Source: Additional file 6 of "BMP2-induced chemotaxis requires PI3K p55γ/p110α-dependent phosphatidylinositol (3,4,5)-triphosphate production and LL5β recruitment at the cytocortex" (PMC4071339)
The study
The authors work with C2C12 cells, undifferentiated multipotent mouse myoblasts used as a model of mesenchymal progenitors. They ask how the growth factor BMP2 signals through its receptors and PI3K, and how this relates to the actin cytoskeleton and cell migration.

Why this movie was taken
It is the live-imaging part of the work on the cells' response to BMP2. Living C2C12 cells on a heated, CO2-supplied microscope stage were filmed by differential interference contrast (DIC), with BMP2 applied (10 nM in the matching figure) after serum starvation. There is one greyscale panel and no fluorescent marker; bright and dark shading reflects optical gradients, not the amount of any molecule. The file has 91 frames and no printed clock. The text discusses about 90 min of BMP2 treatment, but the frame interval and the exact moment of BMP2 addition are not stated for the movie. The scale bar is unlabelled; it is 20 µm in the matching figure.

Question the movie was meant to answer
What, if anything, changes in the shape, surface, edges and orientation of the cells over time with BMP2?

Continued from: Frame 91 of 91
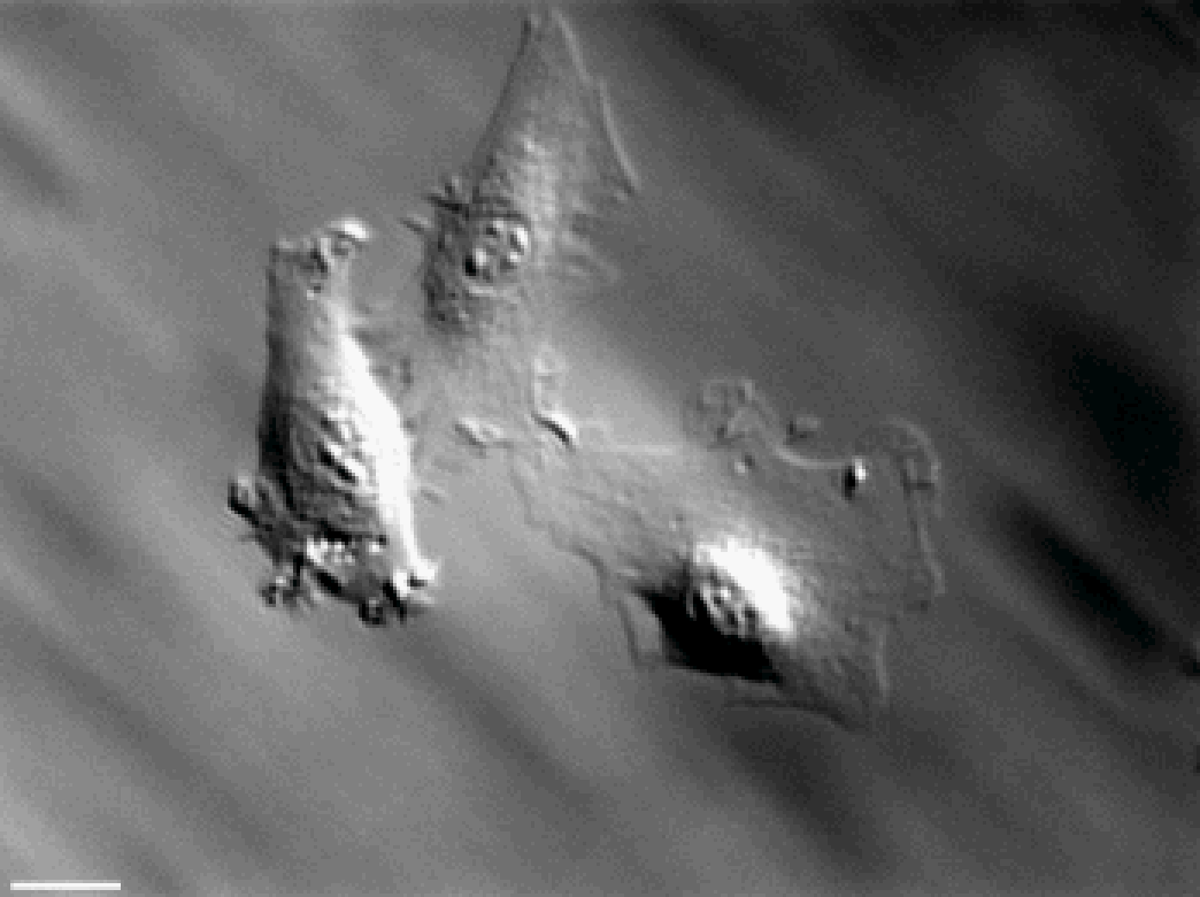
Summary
These myoblast-lineage cells change shape through competition between actin-driven protrusion, adhesion and, probably, myosin contraction. The frame interval is unknown, so times are frame numbers; sizes assume a 20 µm scale bar.

In frames 1–9 only the tailed cell clearly contracts. It retracts the lobe opposite its tail, its footprint falls by about a fifth by frame 6, and its contents move about 8 µm toward the anchored tail. The third cell withdraws its broad lamella but spreads a veil on the other side, and the compact cell's footprint hardly changes. Spikes and small ruffles appear on all three. In frames 9–26 the compact cell gathers protrusion into fewer zones, and ridges rise, fold back and re-form while bodies hardly move.

From about frame 37 some ruffling becomes lasting spread. The third cell's area grows by roughly 45% between frames 26 and 58, then levels off. The compact cell's fan becomes a body extension by 58, meets or overlaps the tailed cell's flank from about 68, and is a sustained sheet by 86. Its nucleus follows by about 10 µm between frames 70 and 91. The tailed cell stays thick, ruffles at either or both ends, and its contents creep about 7 µm farther. By frame 91 the compact and third cells' thin margins meet or overlap.

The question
The movie answers this partly. Shape, surface and edges clearly change. Smooth or ragged margins give way to spikes and ruffles (frames 1–9), with long ridges and folds recurring from frame 7 onward. The compact cell flattens, exposing its nuclear outline and probable nucleoli (frames 46–91). The third cell spreads a broad thin sheet around a body that stays thick. Orientation changes only cell by cell: the compact cell becomes elongated and its nucleus moves toward the fan (frames 58–91), and the tailed cell's dominant end alternates, with no shared direction.

The movie does not show that BMP2 causes any of this. It has no untreated comparison or marked addition time, and contains three cells. In other work, BMP-2 nearly doubled the distance C2C12 cells covered over 16 h, and BMP-2-induced actin reorganisation and migration needed Cdc42 and PI3K signalling and, in parallel, p38 (PMC3030584). Continuous ruffling fits that, but ordinary motility could produce it.

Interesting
1. The tailed cell alone contracts at the start and regains its footprint by about frame 12, while the field is still brightening (frames 1–10). This could be one cell's ordinary lobe retraction, or a response to handling, medium change or BMP2. The contraction is clear, its cause is not. Test it with marked addition of BMP2 or vehicle, many cells and a myosin reporter.

2. Similar ruffles sometimes fold back and sometimes leave a wider lamella, notably in the third cell (frames 26–58). Adhesion may decide which outcome follows. I am fairly sure of the pattern and unsure of the mechanism. Image paxillin and actin by TIRF while varying matrix density or integrin activity.

3. The tailed cell repeatedly restarts protrusion at the end opposite its former tail (frames 14, 37, 78), while the compact cell settles on one front and its nucleus follows. Two competing fronts, perhaps under uniform BMP2, could prevent commitment. The reversals are clear, but this is one cell. Track PIP3 in many cells, compare uniform with graded BMP2, and inhibit PI3K or ROCK.

